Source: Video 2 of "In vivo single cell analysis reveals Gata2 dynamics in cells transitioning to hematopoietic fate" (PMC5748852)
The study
The authors live-image thick slices of mouse embryos carrying a Gata2 reporter, at the stage when blood stem and progenitor cells arise from the endothelium of the dorsal aorta, and follow reporter signal in single cells.

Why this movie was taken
It is one of three example time-lapses of the reporter in aortic slices. A 150 µm transverse slice of a live Gata2Venus embryo (about E10; normal Gata2 function, as far as the text indicates) was cultured at 37°C and imaged by confocal microscopy. Green is Venus, a short-lived fluorescent protein reporting Gata2 expression; red is anti-CD31 antibody injected into the aorta, marking endothelial and cluster blood cells. Single panel, a frame every 15 min; the printed clock (h:min) runs from 00:00 to 07:45. No scale bar. A white arrow marks a site of interest; the file has no detailed caption, so its exact target, the embryo's exact stage and the slice's orientation are unsure.

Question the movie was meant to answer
Do Venus-positive cells at the aortic wall change in position, shape or Venus brightness over several hours, and if so how?

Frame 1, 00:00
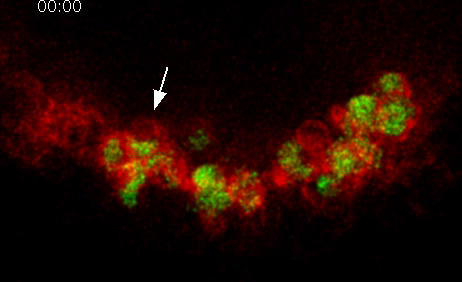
The dorsal aorta at this stage makes blood from its own lining. In other work on mouse embryos, flat hemogenic endothelial cells, mostly in the ventral wall, switch on a blood programme, round up and bulge into the lumen, forming clusters that contain stem and progenitor cells. Gata2 is needed for this endothelial-to-hematopoietic transition and for the survival of the cells it produces. Because Venus is short-lived, its brightness should follow recent Gata2 expression, with some lag, so the movie can test whether a single cell holds its level or moves up and down.

At the start, the transition is already well advanced along this curved stretch of wall. CD31 traces a continuous but uneven lining, and many cells on it are rounded and grouped, as cluster cells are. Venus differs strongly between neighbours: some round cells are bright, others faint, and one round CD31-outlined cell has almost none. This could reflect real differences in Gata2 expression, though focal depth also contributes. Near the arrow, Venus cells are packed into CD31-rich wall, and an elongated, CD31-poor one extends to the convex side, probably the tissue beneath. A dim cell sits off the concave side, probably in the lumen. One frame cannot show whether any is emerging.

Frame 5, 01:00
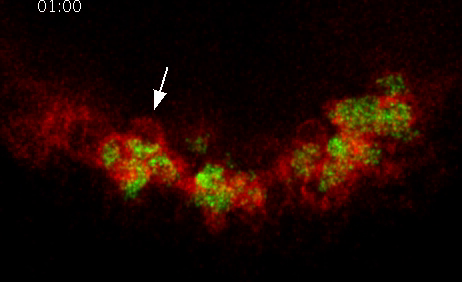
The cluster cells are active, changing shape and sliding against one another within 15-minute steps, but none clearly leaves the wall. This probably reflects actomyosin-driven remodelling of loosely adherent cells, since the slice has no blood flow to push them. In the cluster farther from the arrow, two round Venus cells deform and press together into a broad band, while the lining by the middle cells barely moves, so whole-slice drift is not the main cause. The small CD31-poor Venus cell on that cluster's convex side can no longer be told apart from its neighbours after about 00:15.

At the arrow, a Venus-poor, CD31-outlined dome becomes clearer on the luminal side from 00:30. It may be a cell rounding up or one coming into focus. The dim cell off the wall stays put for the hour, so it may be tethered out of plane.

Venus dips in all three clusters together at 00:45 and recovers by 01:00; such a shared swing comes from imaging or focus, not from Gata2 in each cell. The outermost cluster cell does not recover fully and ends the hour about 40% dimmer, so its loss is its own, but movement out of focus could explain it as well as falling Gata2 expression.

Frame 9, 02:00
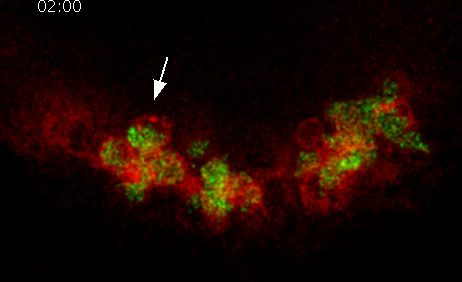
A Venus-positive cell at the arrow shifts toward the lumen, the first movement here that looks like emergence. The CD31 dome sharpens into a near-complete ring by 01:30, with the bright cell at its base. By 01:45 that cell pushes into the ring's outline, and by 02:00 it fills much of it beneath a CD31-rich cap. It may be rounding up within its own membrane, or sliding across a separate Venus-poor cell; a single plane cannot decide. It remains attached, and its Venus stays strong.

In the middle cluster, the luminal Venus cell also rounds up, becoming distinct from its neighbour. In the far cluster, the broad Venus band loosens and an outer cell draws out a tapered process, probably by protrusion or by traction on a remaining contact.

The outermost cell there keeps losing signal. It is faintest at 01:30, when Venus dips in every cluster, and is only partly restored at 01:45; by 02:00 it holds less than half its 01:00 level while the rest of that cluster has changed little. This is a loss particular to that cell, through falling reporter or departure from the plane. The nearby round CD31-outlined cell remains almost Venus-free, so low reporter output can persist for two hours.

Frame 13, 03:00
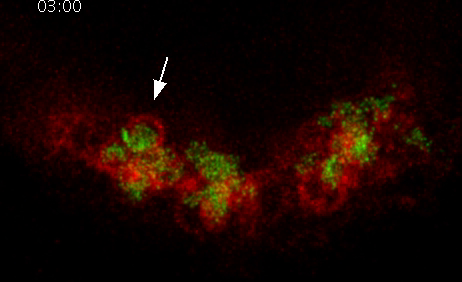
The rounded Venus-positive cell at the arrow stays attached for the whole hour, so moving toward the lumen has not led to release. By 03:00 CD31 arches around it and it remains Venus-positive, which makes rounding up within its own membrane more likely than sliding across a separate Venus-poor cell.

The far cluster keeps remodelling. Its brightest cell contracts from an elongated to a compact shape by 02:30, then spreads slightly by 03:00. Its brief brightening probably reflects concentrated cytoplasm or a focus change rather than a burst of Gata2 expression. The neighbouring cell rounds, then narrows.

Venus in the outer cells there thins to scattered patches, and the tapered cell shrinks to an isolated remnant. Local CD31 also weakens, so cells leaving the plane could explain this as well as falling reporter.

At 03:00 the middle cluster's luminal cell broadens and its Venus merges with that of the off-wall cell, possibly through new contact or overlap in the plane.

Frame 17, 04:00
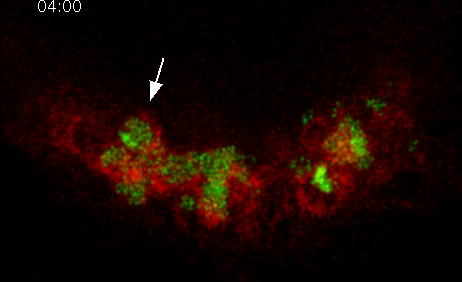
The cells of the arrow cluster and the middle cluster close the gap between them. A moderately Venus-positive cell beside the arrowed one spreads along the wall, and by 03:45 Venus is nearly continuous across to the middle cluster, taking in the off-wall cell. Cell crawling or new adhesion could do this, though overlap in the plane may also contribute; the cells show no sign of fusing.

The arrowed cell stays attached and Venus-positive. It rounds further and fills the space under its CD31 cap by 03:45, again favouring rounding within its own membrane. The luminal cap fades at 04:00, perhaps through a focus change, so this is not evidence of release.

In the far cluster, a small Venus cell at the edge of the CD31 ring condenses from 03:15 and stays the brightest in view to 04:00. Shrinkage concentrating Venus, including early cell death, could explain this as well as rising Gata2 expression. The outer Venus patches there dwindle to fragments, which fits loss from the plane, reporter decline or cell breakdown.

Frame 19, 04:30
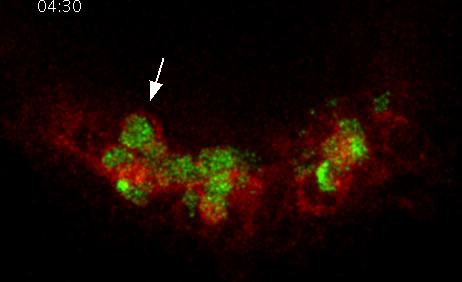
A compact, intensely Venus-positive spot forms in the cell at the outer base of the arrow cluster. It appears by 04:15 and is sharper by 04:30, while the rest of that cell stays moderate. A rise in Gata2 expression should brighten the whole cytoplasm, so local condensation is more likely, perhaps a dying fragment, engulfed debris or a small overlapping cell.

The far cluster's brightest cell remains bright but bends into a crescent along the inner edge of the CD31 ring. It is probably being moulded against a Venus-poor neighbour, or its cytoplasm displaced by a vacuole. Such reshaping makes simple shrinkage a less complete explanation.

The arrowed cell stays round, attached and Venus-positive. The bridging and middle-cluster cells become more distinct by 04:30, supporting contact or overlap rather than fusion. Beneath them, the small CD31-poor Venus cell draws out a thin tail away from the lumen, probably a protrusion.

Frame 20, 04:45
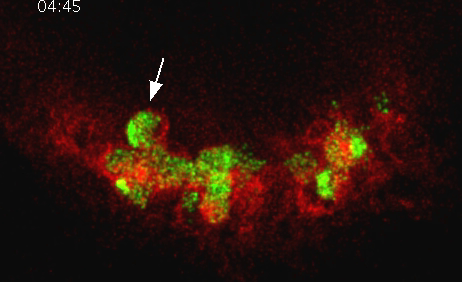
The arrowed cell becomes lopsided while staying attached to the cluster. Its Venus was stronger on the side facing the middle cluster at 04:30; now it concentrates along the opposite flank, and a Venus-poor space opens between it and the CD31 arch. The whole image is displayed brighter at 04:45, by roughly a third in both signals, so the cell's overall brightening is largely not biological. The swap of sides remains after allowing for this, and points to cytoplasm moving within the cell, or a shift in focus, rather than new Gata2 expression. A vacuole, the nucleus, a membrane bleb or a Venus-poor neighbour under the arch could occupy the space. Vacuole-like spaces are known in other systems: some emerging cells of the zebrafish aorta carry fluid-filled pseudo-vacuoles [PMC11136496].

In the far cluster, the crescent fills out into a compact patch, which argues against a fixed vacuole there, and the cell above keeps its Venus on the outer side. A dim Venus cell beside them becomes easier to see, partly because of the brighter display.

The spot at the arrow cluster's base persists, slightly elongated. Beneath the middle cluster, the small cell's tail is reduced to a faint speck, consistent with retraction or focus loss.

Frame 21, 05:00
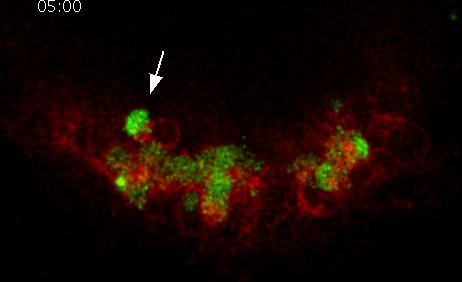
The arrowed Venus-positive cell compacts and pulls away from the CD31 arch beside it. It becomes smaller and brighter and sits slightly farther into the lumen, on a narrow CD31-rich base that probably still holds it to the cluster. Toward the middle cluster, the arch is now a thin, nearly complete ring without Venus. It may be a large membrane bleb of the arrowed cell, filled with fluid before cytoplasm flows in, or a separate Venus-poor cell; one plane cannot decide. A bleb is plausible: in another reporter slice of this study, an emerging cell at the wall shows a clear, Venus-poor dome in transmitted light, which Venus then fills within about 30 minutes.

The cell's outline shrinks by about a fifth from 04:30 while its summed Venus rises only about a tenth. Compaction therefore explains most of the brightening, and a rise in Gata2 expression is not needed.

In the far cluster, the compact Venus patch broadens and shifts lumenward, leaving the CD31 ring beneath it largely Venus-free; this looks like two adjacent cells. The outermost Venus fragment disappears, through focus or loss. The spot at the arrow cluster's base persists and rounds up, consistent with condensed material.

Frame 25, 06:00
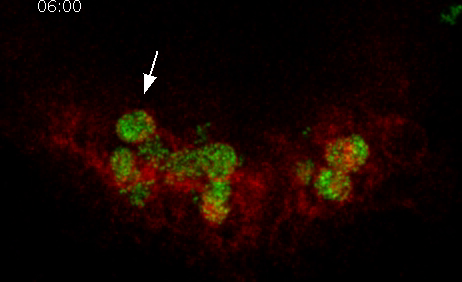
The arrowed Venus-positive cell re-expands while staying at the luminal edge of its cluster, so it has still not clearly detached. The Venus-free CD31 ring is gone by 05:15, leaving a CD31-rich patch on that side while the cell is still compact and at its brightest. By 05:30 the cell is larger and rounder with CD31 at its margin, and its Venus is dimmer and more even. Loss of the ring followed by regained volume fits a retracted membrane bleb, although a separate neighbour could have left the plane. Its profile grows by almost a third while mean Venus falls by a quarter and the summed signal hardly changes, so this dimming is mostly dilution, not falling Gata2 expression.

The intense spot at the cluster's base also vanishes by 05:15, through dispersal, clearance or focus; the adjacent cell persists as a Venus-positive oval, so no death of that cell is evident.

By 06:00 the middle cluster's luminal cell and two far-cluster cells have rounded into clearer units, probably as cortical tension rises and contacts loosen. The small CD31-poor cell beneath the middle cluster fades to a speck by 05:45, through focus, movement or reporter loss. Far from these clusters, at the edge of view, a Venus-positive, CD31-poor body spreads and changes outline; it is probably a motile cell, of unknown type.

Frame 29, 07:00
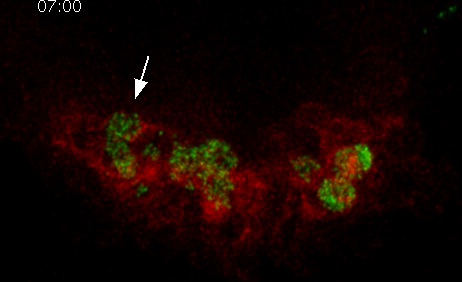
The arrowed Venus-positive cell slides along the luminal face of its cluster instead of detaching. It flattens into an oval by 06:15 and moves about a third of its own diameter away from the middle cluster, without retreating toward the wall. Venus from the oval cell beneath reaches up to it by 06:30, and the two form a continuous column to 07:00, probably through renewed adhesion or crawling by the lower cell, though overlap is possible.

The arrowed cell's mean Venus falls by about 40% over the hour, most steeply after 06:45. Its profile does not enlarge, so dilution explains this poorly. Venus also weakens in the middle-cluster cells, where CD31 at the base stays strong, while the far cluster falls by only about a tenth. Uniform bleaching is therefore unlikely. Lower recent Gata2 expression is plausible, but the profile shrinks by about a fifth in the last step, so a local focus shift remains possible.

A CD31 arch beside the arrowed cell, faint at 06:00 and clear at 06:15, flattens over the hour. The bridging cell's Venus shrinks to a small patch beneath it, reopening the gap between clusters. The arch may be that neighbour's own luminal membrane over a Venus-poor region, or a bleb. A dim Venus fragment off the middle cluster, near where the off-wall cell once lay, is lost by 07:00; whether it is the same cell is unclear.

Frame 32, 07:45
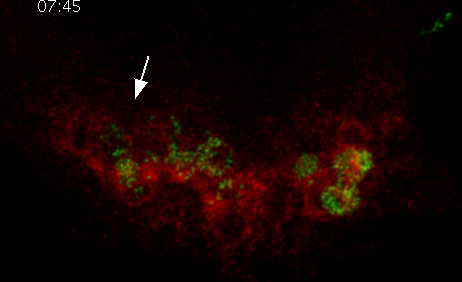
The arrowed cell loses almost all visible Venus as the movie ends, while its neighbour beneath keeps moderate signal. Its profile shrinks to well under half its 06:45 area by 07:30, as the pair narrows into a patchy column, and only scattered specks remain at 07:45. The slower decline before this could include lower Gata2 expression, but the last step removes most of the remaining signal in 15 minutes, probably too fast for turnover of even a short-lived fluorescent protein. The cell's CD31 outline is lost as well, falling much more than CD31 in the far cluster. The cell has therefore probably left the plane; its release or death is not shown.

The middle cluster's cells also become dim and patchy, one with a thin strand toward the lumen, although CD31 at their base persists. The far cluster holds its Venus better, again arguing against uniform bleaching. Its lower cell develops a Venus-poor centre, perhaps a vacuole or nucleus. The small cell beside it rounds up by 07:30 and brightens, but Venus rises in all clusters at that time point, so the brightening is partly shared.

Over the movie, neighbouring cells follow different Venus courses as they reshape, but this plane does not establish repeated pulses of Gata2 expression.

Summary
In the mouse aorta, hemogenic endothelial cells switch on a blood programme, round up and form clusters in the lumen; in other work, this requires Gata2. Here clusters already line the wall at 00:00, with Venus differing between neighbouring cells. They then remodel constantly without blood flow, probably through cortical tension and changing adhesion. At the arrow, a Venus-positive cell moves lumenward by 02:00, stays attached, compacts at 05:00–05:15, re-expands by 05:30, then flattens and slides sideways along its cluster by 07:00 while a lower cell reaches up to it. A bridging cell links the arrow and middle clusters at about 03:45–04:30, and the link later thins. In the far cluster, cells become compact, bend into a crescent (04:30) and round into distinct units by 06:00. Venus fades at the arrow and middle clusters from 06:00 to 07:45, while the far cluster keeps bright cells. No cell is clearly shown being released into the lumen, and none is shown dividing.

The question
The movie answers this partly. Position and shape clearly change: the arrowed cell moves lumenward and rounds (00:00–03:00), compacts and re-expands (05:00–05:30), then flattens (06:15). Far-cluster cells bend and round (04:30, 06:00). Visible Venus also changes, and differently among cells: the arrowed cell's mean Venus falls by about 40% from 06:00 to 07:00 while the far cluster falls by about a tenth, which argues against uniform bleaching. Falling Gata2 expression is plausible for that hour, but the near-total loss at 07:45 is abrupt and comes with loss of the cell's CD31 outline, so it probably left the plane. Brightening at 05:00–05:15 matches a smaller profile, and dimming at 05:30 matches re-expansion. Two imaging effects limit the rest: Venus often rises and falls by roughly 15–25% in all clusters together between time points, and the 04:45 image is displayed about a third brighter. Repeated rises and falls of Gata2 expression within one cell are not established; whole-cell Venus from z-stacks, normalised to a constant reporter, would be needed.

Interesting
1. A Venus-poor CD31 dome or ring borders the arrowed cell at 01:30 and 05:00 and is gone by 05:15; a CD31 arch returns by 06:15, this time over the remnant of the bridging cell. The first two could be blebs helping the cell change shape, or a neighbour crossing the plane. Another slice of the study shows a clear dome that Venus later fills, which supports blebbing; confidence is moderate to low. Fast z-stacks with membrane and cytoplasmic labels would separate these; myosin inhibition would test blebbing.

2. An intense Venus spot at the arrow cluster's base appears by 04:15 and vanishes by 05:15, while the adjacent cell persists. It may be condensed or engulfed material. Its brief presence is clear, its identity uncertain. Annexin V and lysosomal dyes could test this.

3. Late fading affects the arrow and middle clusters, while the far cluster stays brighter. Local signals could coordinate Gata2 expression, but slice tilt is equally plausible; confidence is low. Imaging whole clusters with a constitutive nuclear reporter, then measuring Gata2 RNA, would test this.

